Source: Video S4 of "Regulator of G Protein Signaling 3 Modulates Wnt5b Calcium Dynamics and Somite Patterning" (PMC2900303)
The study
The authors use morpholino knockdown, RNA injection and live calcium imaging in zebrafish embryos to ask what the G protein regulator Rgs3 and the secreted ligand Wnt5b do in calcium signalling and body axis formation.

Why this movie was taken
It is one of a set of somite-stage recordings, alongside a wild-type embryo, an rgs3 morphant and an rgs3 morphant co-injected with rgs3 RNA. This embryo was injected with wnt5b morpholino and the ratiometric calcium dye Fura-2. It is held in low-melt agarose in a dorsal posterior view, aimed at the developing somites and tailbud. Single panel; each frame is a pseudocolored 340/380 nm ratio image: blue is low calcium, yellow/red is high. Image pairs were collected every 15 s, and the caption gives a two-hour period; the file has only 128 frames, so the real time between frames is unsure. No clock or scale bar is described.

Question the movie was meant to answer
In an embryo with wnt5b knocked down, what does calcium do in the somite and tail region over time: where, how often, how large and how long are any changes?

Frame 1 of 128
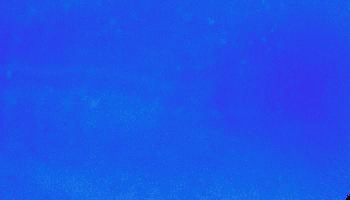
The trunk and tailbud of this somite-stage zebrafish embryo are building the body axis: tailbud progenitors feed presomitic mesoderm, which segments into somites on either side of the notochord and neural tube, while a thin enveloping layer covers the outside. Cells here normally keep cytosolic calcium near 100 nM by pumping it into the ER and out across the plasma membrane. Wnt5b, binding Frizzled receptors, can act through G proteins and phospholipase C to make IP3, which opens ER channels and releases calcium in brief pulses; Rgs proteins speed G protein shut-off and so shape such pulses. With wnt5b knocked down, the movie asks how much of this activity remains, and where.

At the start the tissue is at rest. The Fura-2 ratio is low throughout, and no cell or group of cells stands out as strongly elevated. A few cell-sized spots sit barely above their surroundings; they could be weak or fading transients, or just noise, and only later frames can tell. The gentle regional gradients probably reflect tissue thickness or yolk background as much as real calcium differences. Somite borders are not resolved, so any event can be placed only roughly. One quiet frame cannot show that signalling is lost, because transients are brief and sporadic.

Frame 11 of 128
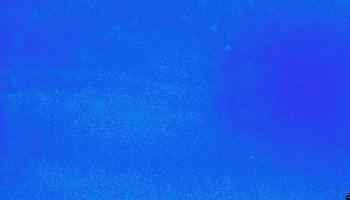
No cell in the wnt5b-knockdown trunk or tailbud fires a clear calcium transient over these ten frames. An ER release pulse should make one cell jump above its neighbours and then recover as pumps clear the calcium, and none does. The faint cell-sized spots from the start mostly persist, shifting slightly in the same direction, so they are more likely cells with a steadily higher ratio, or local dye differences, than the fading transients I considered earlier. Their shared shift suggests whole-tissue movement, from axis growth or the embryo settling.

The Fura-2 ratio does rise across nearly all of the embryo: the midline bands, the patch beside them, both flanks and the strips between go up together, most of it in the first five frames, while the rounded low-ratio region barely changes. The rise has no moving front and stays near the bottom of the scale. Resting calcium may be climbing slightly everywhere, but settling of focus or of the illumination as recording starts would look the same. It is too early to judge how much signalling persists without Wnt5b.

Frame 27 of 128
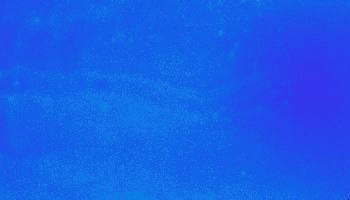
Cells in the wnt5b-knockdown trunk still hold calcium close to rest: none shows the sharp jump and recovery of an IP3-driven ER release. The cell-sized spot beside the midline persists throughout, varying only as much as the frame-to-frame flicker, which supports a steadily higher ratio or local dye difference. A couple of other faint spots become discernible lateral to the midline and then linger, so they fit cells coming into view better than brief pulses.

The early ratio rise has mostly stopped: the patch, the midline bands and the tissue beside them are nearly flat, which fits settling at the start better than calcium building up. The midline bands also sharpen, probably through a focus change.

The tissue keeps moving. Spots near the low-ratio region travel farther posteriorly than those at the opposite end, and that region's edge retreats posteriorly. Spots on one flank also move toward the midline faster than the midline itself shifts, and the opposite flank edges the other way. Lengthening with narrowing is what axis extension would give, which Wnt5b loss is known to reduce rather than abolish, though tilt could contribute.

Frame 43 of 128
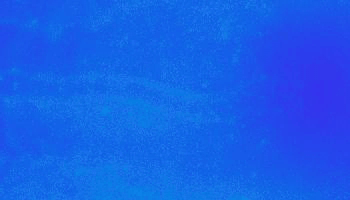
Calcium in the wnt5b-knockdown trunk stays near rest, and no cell shows a convincing rise and recovery. The cell beside the midline keeps its slightly higher Fura-2 ratio throughout, which is much longer than expected for a brief IP3-driven pulse. The broader patch next to it only flickers, so the earlier slow rise has mostly levelled off there. That argues against calcium building up progressively.

One faint spot becomes discernible lateral to the midline, near the low-ratio region. It could be a small transient, but it is no stronger than the lingering spots, so a cell drifting into focus is just as likely.

The tissue continues to stretch gently: a lateral spot near the low-ratio region shifts farther along the axis than the midline cell. Some axis extension may therefore continue with little detectable calcium signalling, although tilt remains possible and wild-type activity is needed for comparison.

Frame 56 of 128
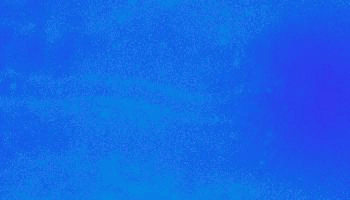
Cells in the wnt5b-knockdown trunk still fire no convincing calcium transient. The midline cell keeps its slightly raised Fura-2 ratio and barely moves along the axis, so it still fits a steady difference in calcium or dye rather than IP3-driven release. Faint spots beside the low-ratio region come and go at about the level of the flicker, so weak pulses there can be neither counted nor excluded.

The tissue fluctuates without a trend until the last frame of the interval, when the ratio steps up everywhere at once: midline bands, adjoining patch, both flanks, and the low-ratio region by at least as much. A spreading calcium wave should start somewhere and advance, but this rise shows no origin or front and stays low on the scale. A frame-wide change in illumination or ratio is therefore likelier than synchronous ER release; whether it lasts will help decide.

Axial stretching is now slight, but both flanks still edge toward the midline, so the axis may be narrowing more than it lengthens.

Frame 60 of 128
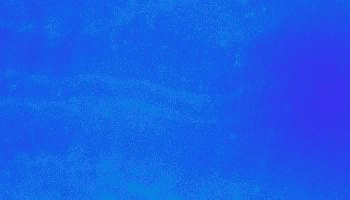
The wnt5b-knockdown trunk returns toward its earlier low Fura-2 ratio, so the step-up at the end of the last interval does not persist. The ratio falls over these four frames, fastest in the first, in the midline bands, the adjoining patch and the lateral tissue on both sides, with no front and no region clearly leading. Pumps clearing a calcium pulse could lower the ratio this quickly, but separate tissues would have to release and recover almost together. The low-ratio region drops by about as much as the rest, which strongly favours a frame-wide fluctuation in illumination or ratio over ER release.

As the broad signal falls, the midline cell still stands slightly above its neighbours, apart from one frame where it nearly blends in, consistent with a steady local difference. Near the low-ratio region, one lateral spot fades and another becomes faintly discernible, both too weak to count as transients. No cell shows a convincing IP3-driven pulse, and no axial movement is clear over so short a stretch.

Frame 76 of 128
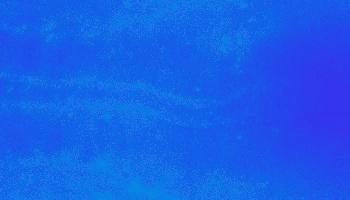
Cells in the wnt5b-knockdown trunk remain near resting calcium, and no cell completes a convincing rise and recovery. The broad step-up does not recur at that size, which fits a passing frame-wide fluctuation, although its absence cannot prove that cause. A small spot beside the posterior end of the midline bands stands out most in the last frame, but it has been faintly discernible on and off through the interval. It is therefore more likely a cell with a slightly higher ratio, or one drifting in and out of focus, than the start of an ER release.

The clearer change is mechanical. The flank on one side moves toward the midline about twice as far as the midline bands shift in that direction, while the opposite flank stays nearly still as the bands approach it. Measured from the midline, both flanks therefore close in. A slight roll or drift can explain the shared sideways shift, but narrowing on both sides fits mediolateral convergence of the tissue beside the midline better than rolling alone. The bands also look more distinct, probably through focus rather than rising calcium.

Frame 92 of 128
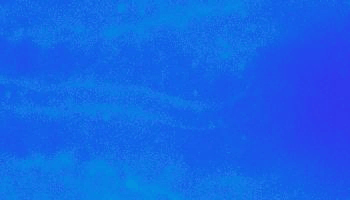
Cells in the wnt5b-knockdown trunk still show no clear IP3-driven rise and recovery. The small spot beside the posterior midline bands remains faintly discernible in most frames, the midline cell persists, and a compact spot in one lateral flank becomes more distinct and then lingers. A tiny spot also appears at the posterior end of one midline band in the last few frames, too recently to be called a transient.

The Fura-2 ratio steps up for a single frame at about frame 80 and again at the end, in the bands, both flanks and the low-ratio region together. Recurring, frontless jumps shared by unrelated tissues look like illumination or ratio fluctuation rather than coordinated ER release. Beneath them, both flanks drift slowly upward while the strips beside the midline stay flat.

The paraxial strips are probably the somite-forming mesoderm, because the inner edge of one flank now becomes lobed beside them, like a row of somite borders. Both flanks also continue to close on the midline as the bands shift sideways, so narrowing of the trunk accompanies any rolling.

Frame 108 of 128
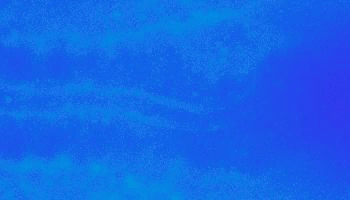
Cells in the wnt5b-knockdown trunk remain near resting calcium, and none shows a convincing IP3-driven rise and recovery. The tiny spot at the posterior end of one midline band stays faintly discernible through most of this stretch, so it is more likely a cell with a steady ratio difference than a release pulse. The midline cell and the compact lateral spot also linger. A few other specks show only briefly, at about the level of the flicker.

The last broad step-up falls back in the very next frame. The ratio then dips at about frame 96, jumps at 97 and rises again at 108, each time in all tissues at once, so these are best read as frame-wide fluctuations and not calcium events.

The mesoderm's segmentation is now plainer. The inner edges of both flanks are scalloped at fairly regular intervals, about one and a half times the gap between the midline bands, and similarly on both sides, which fits somites lying between flank and midline. The bands shift sideways, most at the anterior end, so some bending is likely, but both flanks still draw nearer to them, which bending alone does not explain.

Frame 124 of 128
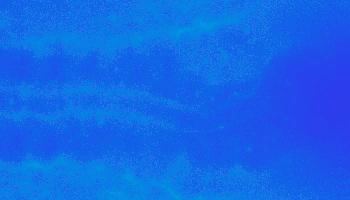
Cells in the wnt5b-knockdown trunk still hold calcium near rest, and none makes a convincing IP3-driven rise and recovery. The tiny spot at the posterior end of one midline band persists and becomes more compact. A second speck, near the low-ratio region, also persists through the interval and moves slowly posteriorly, so it behaves like a cell or particle carried with the tissue and not like a pulse. The small spot beside the posterior midline bands loses contrast, probably by drifting out of focus.

Both flanks gain ratio while the paraxial strips and midline bands change less, and the lengthwise streak on one flank sharpens most. This gradual rise outside the strips could be resting calcium, but tissue thinning over yolk, focus or dye loading could produce it too.

The scalloped flank edges are clearest now, with a further notch toward the tail, as expected if segmentation is advancing. One flank moves toward the midline, and posteriorly the opposite flank moves to meet it, which favours convergence over simple rolling.

Calcium signalling appears sparse or below detection, but brief or weak pulses could be missed.

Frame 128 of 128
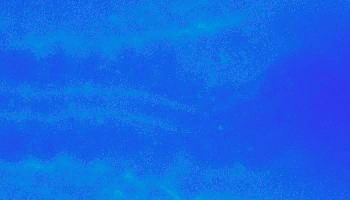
Cells in the wnt5b-knockdown trunk end the movie near resting calcium, and none completes a convincing IP3-driven rise and recovery. The tiny spot at the posterior end of one midline band almost blends into its surroundings, then returns in place. The speck near the low-ratio region also fades, briefly reappears and weakens again. Both changes stay within the flicker, so neither is a countable pulse, and the posterior spot is less steady than I suggested. A few lateral spots on both flanks look slightly crisper at the end, probably through focus or noise, since none rises far.

Across the movie, calcium activity is therefore sparse or below detection, with no spreading wave. That fits a contribution of Wnt5b to ER calcium release, but this embryo alone cannot show it. The wild-type recording must show what was lost, and with the frame interval uncertain, pulses that are weak or briefer than the sampling could have been missed.

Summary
Zebrafish tailbud progenitors supply mesoderm that segments into somites as the axis extends. From other work, Wnt5b can drive calcium release in zebrafish embryos through phospholipase C and IP3 [PMC5423769], while Rgs proteins speed G protein shut-off. In this wnt5b-knockdown embryo, cells stayed near the bottom of the Fura-2 scale throughout, and none completed a convincing rise and recovery. A tissue-wide rise came mostly in the first five frames; afterwards only the flanks kept climbing. Broad step-ups at about frames 56, 80, 92, 97 and 108, and a dip at 96, struck all tissues at once and reversed within one to a few frames, so illumination or ratio fluctuation is likelier than coordinated release. Meanwhile morphogenesis continued: posterior tissue moved tailward early, and both flanks closed on the midline, narrowing the anterior trunk by about 12–14% between frames 60 and 124. A shared sideways shift suggests some roll or bend as well. Scalloped, somite-like borders became clear on both sides from about frame 90. Total duration is about 32 min at 15 s per frame, or about two hours by the caption.

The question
The movie answers partly. In this embryo, somite and tail cells showed no unambiguous calcium transient and no spreading wave, so I count none, and no event size or duration can be measured. Many spots lingered for tens of frames, such as the midline cell; others flickered at noise level. The companion recordings show what an event looks like. In the wild-type embryo, one lateral patch rises and recovers over about frames 101–114, more than twice the size of any patch-sized fluctuation here. In the rgs3 morphant, large patches flash for a single frame, at 16 and 40. An event like these would have stood out here; a faint single-cell pulse could have been missed. Since the wild-type file holds only one such obvious patch, the contrast with this embryo is suggestive, not proof that Wnt5b loss caused the quiet. More embryos, and proof that the dye could respond here, are needed.

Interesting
1. Both flanks gain ratio steadily from about frame 28 to the end, while the paraxial strips hardly change and the midline bands rise little. Tissues may hold different resting calcium, but thickness, yolk background, focus and dye loading are equally plausible. I am confident of the pattern, not its cause. Calibrated Fura-2 with background subtraction and z-stacks, or a genetically encoded ratiometric sensor, would test it.

2. The inner edges of both flanks become scalloped at fairly regular spacing, similarly on both sides, so the low-ratio lobes are probably somites. Borders seem to appear progressively toward the tail, roughly one per 35–40 frames. If zebrafish added one about every 30 min, as is usual at 28.5 °C, the file would span nearer two hours than 32 min; this is a guess. Confidence in somites is moderate. Membrane labelling with a visible clock would settle both points.

3. Both flanks approach the midline, so the trunk narrows despite Wnt5b knockdown. In untreated zebrafish the presomitic mesoderm also narrows and converges as it lengthens [PMC7612712]. Some convergence may thus persist without Wnt5b, or the knockdown is partial; roll could add to the apparent change. Confidence is moderate. Nuclear tracking in three dimensions, compared with wild type, would distinguish these.

